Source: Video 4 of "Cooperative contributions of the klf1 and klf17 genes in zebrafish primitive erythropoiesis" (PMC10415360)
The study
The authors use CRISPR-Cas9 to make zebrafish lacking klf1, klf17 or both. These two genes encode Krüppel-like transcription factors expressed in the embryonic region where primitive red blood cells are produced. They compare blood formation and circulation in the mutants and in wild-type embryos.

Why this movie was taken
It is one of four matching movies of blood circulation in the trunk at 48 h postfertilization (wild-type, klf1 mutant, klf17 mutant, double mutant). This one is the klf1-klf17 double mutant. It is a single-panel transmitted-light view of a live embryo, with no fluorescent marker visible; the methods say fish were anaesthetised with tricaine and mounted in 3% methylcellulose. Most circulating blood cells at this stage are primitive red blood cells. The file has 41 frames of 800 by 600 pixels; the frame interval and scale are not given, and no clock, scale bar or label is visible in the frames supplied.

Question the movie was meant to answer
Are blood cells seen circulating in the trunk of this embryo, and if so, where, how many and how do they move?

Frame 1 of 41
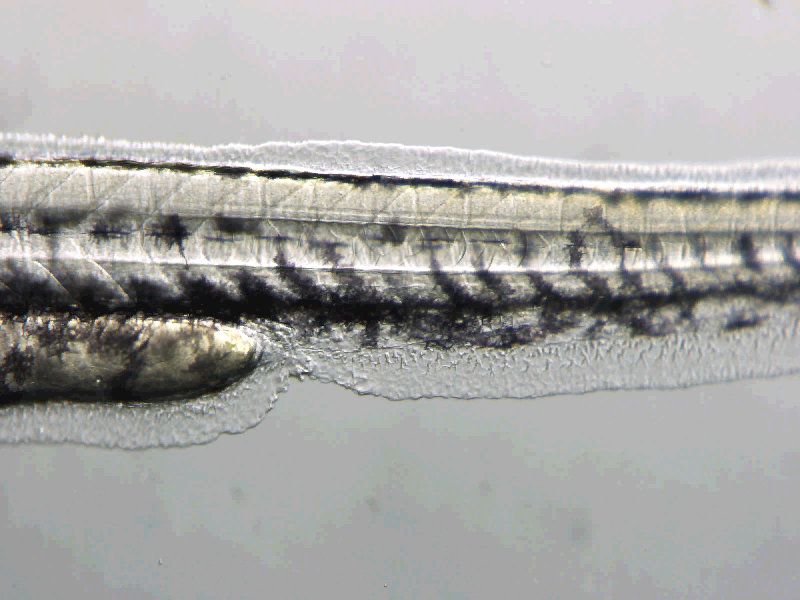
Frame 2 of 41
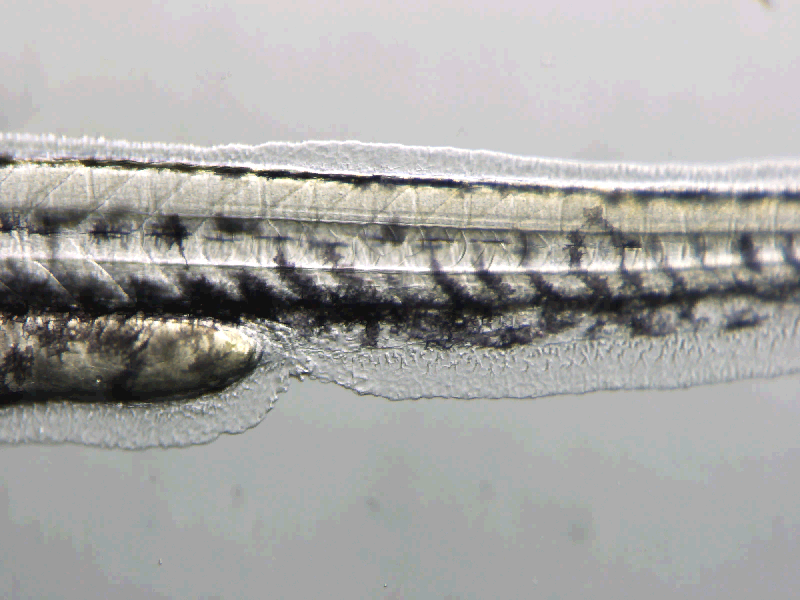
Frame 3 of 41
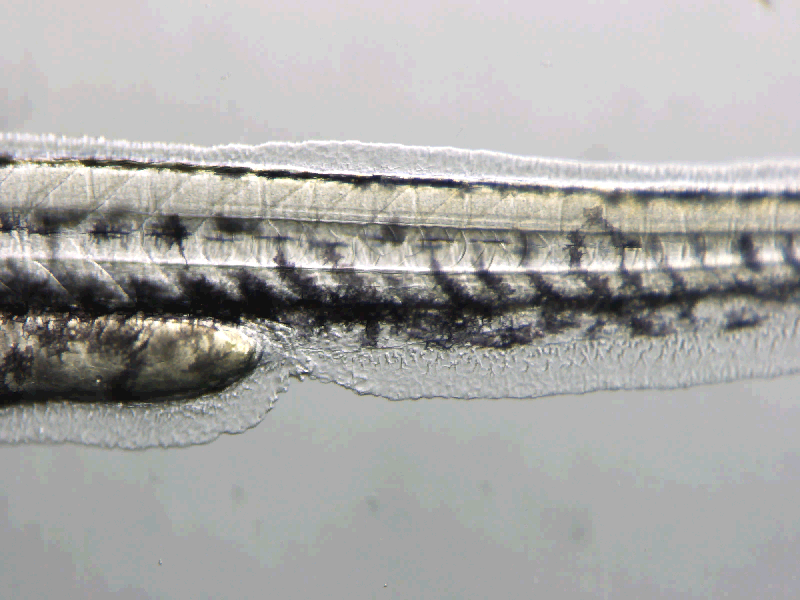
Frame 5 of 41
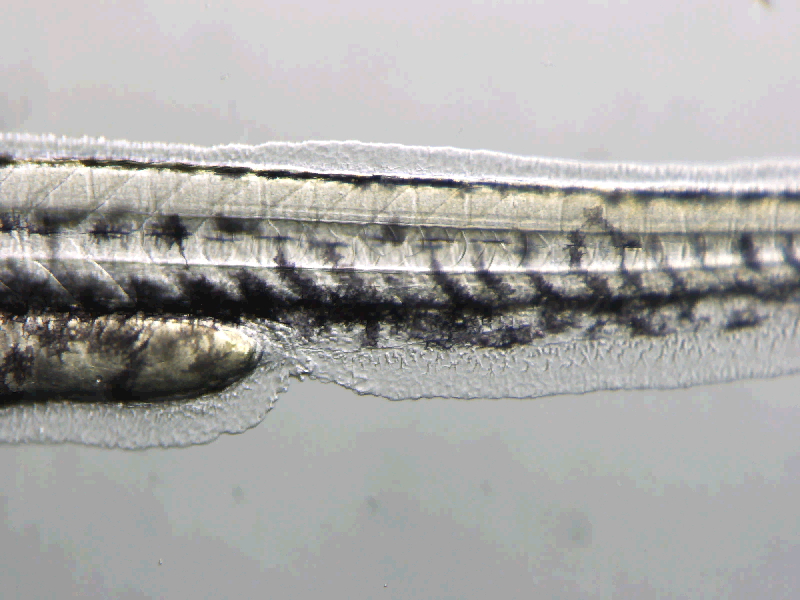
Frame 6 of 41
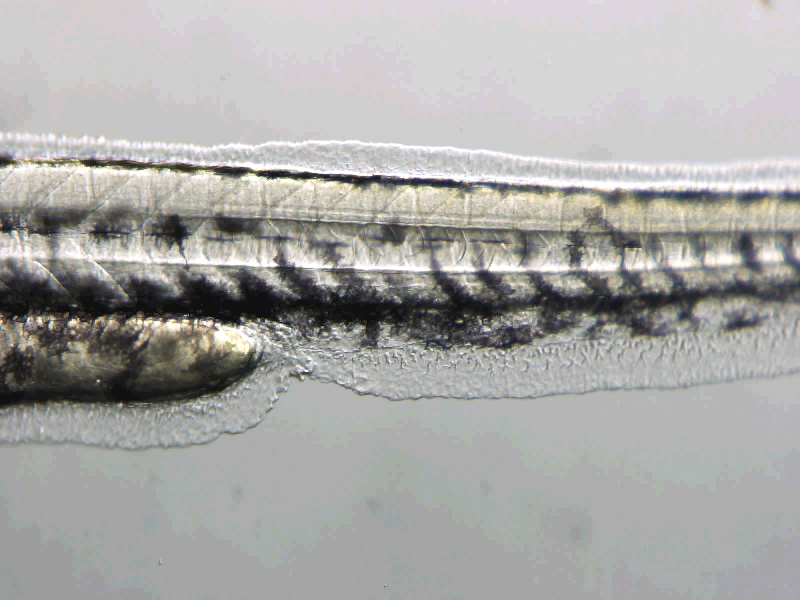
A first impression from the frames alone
The circuit is open and pulsing, but its side branches carry few cells. The serial notes record flow in the aorta, intersegmental vessels, dorsal longitudinal vessel and caudal vein, with only about six cells (three to eight) visible at a time in the side branches. The matching movies were counted at about 17 (wild type), 19 (klf1 mutant) and 23 (klf17 mutant). A failed heart or unbuilt vessels would not give directed flow around the whole loop, so the shortage is probably in the cells themselves. The drop appears only when both genes are missing, which would fit klf1 and klf17 covering for each other in primitive red cell formation. This rests on one embryo per genotype, and crowded vessels in the other movies were undercounted.

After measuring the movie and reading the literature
Double mutant fish embryo has too few circulating cells
In one zebrafish embryo lacking both klf1 and klf17 the blood still pulses through open vessels but carries far fewer cells than in three comparison embryos, which is the result the source paper itself reports.

The decisive tests, counts in many genotyped siblings and rescue with one gene, cannot be run on these movies. What follows compares one double-mutant embryo with three controls at 48 hpf, and one mutant with one wild type at 3 dpf.

The embryo lacking klf1 and klf17 moves blood through an open circuit but with few cells. I registered the four 48 hpf movies, removed the static image and counted dark moving spots. The double mutant shows about 7 per frame in the intersegmental vessels, against about 29 in wild type, 29 in klf1 and 17 in klf17; blank background gave none. It is the lowest of four at every threshold, also when pigmented areas are excluded. The size of the drop is less certain: at the strictest threshold the dorsal longitudinal vessel nearly matches the klf17 embryo. The first reader's count of six is sound; its control counts and ranking are not reproduced.

Beating and flow continue. Single cells can be followed along vessels, tracks run both up and down, and the aortic beat period is 7 frames against 7.3 to 7.8. Cells do not cross the side branches fast enough to explain the low count. Scale and the darkness of detected cells match.

The title's contrast between poor side branches and a moving aorta needs softening. Motion variance, a rough stand-in for cell content, also falls in the aorta and vein, so the shortage looks general. Some extra loss in the side branches is not excluded.

At 3 dpf the mutant movie again shows fewer cell passages at every threshold, but the ratio ranges from 1.4 to 4.8, and slower flow in that embryo may contribute. I also saw faster diastolic aortic flow at 48 hpf; it reversed at 3 dpf, so I dropped it.

The source paper states the finding outright, citing these videos. It plots intersegmental counts for five mutants and six wild types, and shows reduced haemoglobin, fewer red cells on the yolk, larger nuclei, persistent gata1 in circulating cells and lost maturation genes. It proposes cooperation between the genes. Earlier work found circulating blood in klf17 mutants, and preserved heart rate and arterial flow with few red cells is reported in gata1 morphants.

The observation is real. The interpretation is supported, mainly by the paper's own experiments; this movie cannot test the cause. It is the paper's headline result and nothing in it is new.

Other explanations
1) Weak heart or blocked vessels: equal beat period, directed pulsatile flow, cells moving both ways; heart output was not measured; about 0.03. 2) Cells diverted from the side branches with a normal total: aorta and vein variance also fall, about 2.4- to 5-fold, so this is not needed; the DLAV drop at the middle setting (4.3- to 14-fold) is larger against some controls, so extra loss on top of anaemia is not excluded; about 0.03 as main cause. 3) Faster transit through ISVs: net speed 4.3 px/frame against 2.8-4.1, a factor of up to 1.5, too small for a 2.4- to 4.2-fold ISV drop; tracking is less reliable in crowded controls; about 0.02. 4) Pale or hidden cells: equal spot contrast among detected spots, similar bright area, same order in bright pixels; cells below the lowest threshold would be missed, and paler cells would lower variance too; about 0.03. 5) One unusual embryo or a general delay: the 3 dpf movie and the paper's n=5 argue against the first; no developmental staging was measured here; about 0.04.

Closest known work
Nearest: PMC10415360 (source, opened): the same finding with more embryos and the same interpretation; nothing in the main finding is left as new. PMC6763433 (opened, passages): klf17 mutants have circulating blood while klf17 morphants have fewer erythrocytes; no double mutant in the passages read. PMC10721208 (opened, passages): gata1 morphants at 53-57 hpf, heart rate (p=0.44) and caudal artery flow (p=0.86) do not depend on haematocrit, and ISVs are narrower; same separation of few cells from preserved beating, different gene. PMC11434009 (opened, passages): klf1 acts downstream in creg1-mutant anaemia. PMC12948261 (not opened, abstract only): Nap1l4a with Scl/Klf1 in zebrafish primitive erythropoiesis.

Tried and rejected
Selective emptying of side branches: not needed, not fully excluded. Faster ISV transit: too small. Slower heart: period equal. Faster diastolic aortic flow: reversed at 3 dpf, dropped. My earlier single-threshold 3 dpf result (31 events in 322 frames against 138 in 376) is near the strong end of the range: other thresholds give ratios down to 1.4. A check returned no output and was redone as checks. Could not be run here: blinded counts in more genotyped siblings, flow cytometry, rescue, and a check of Videos 7-8 (movie limit reached). Frame rate is not given, so speeds are px per frame.

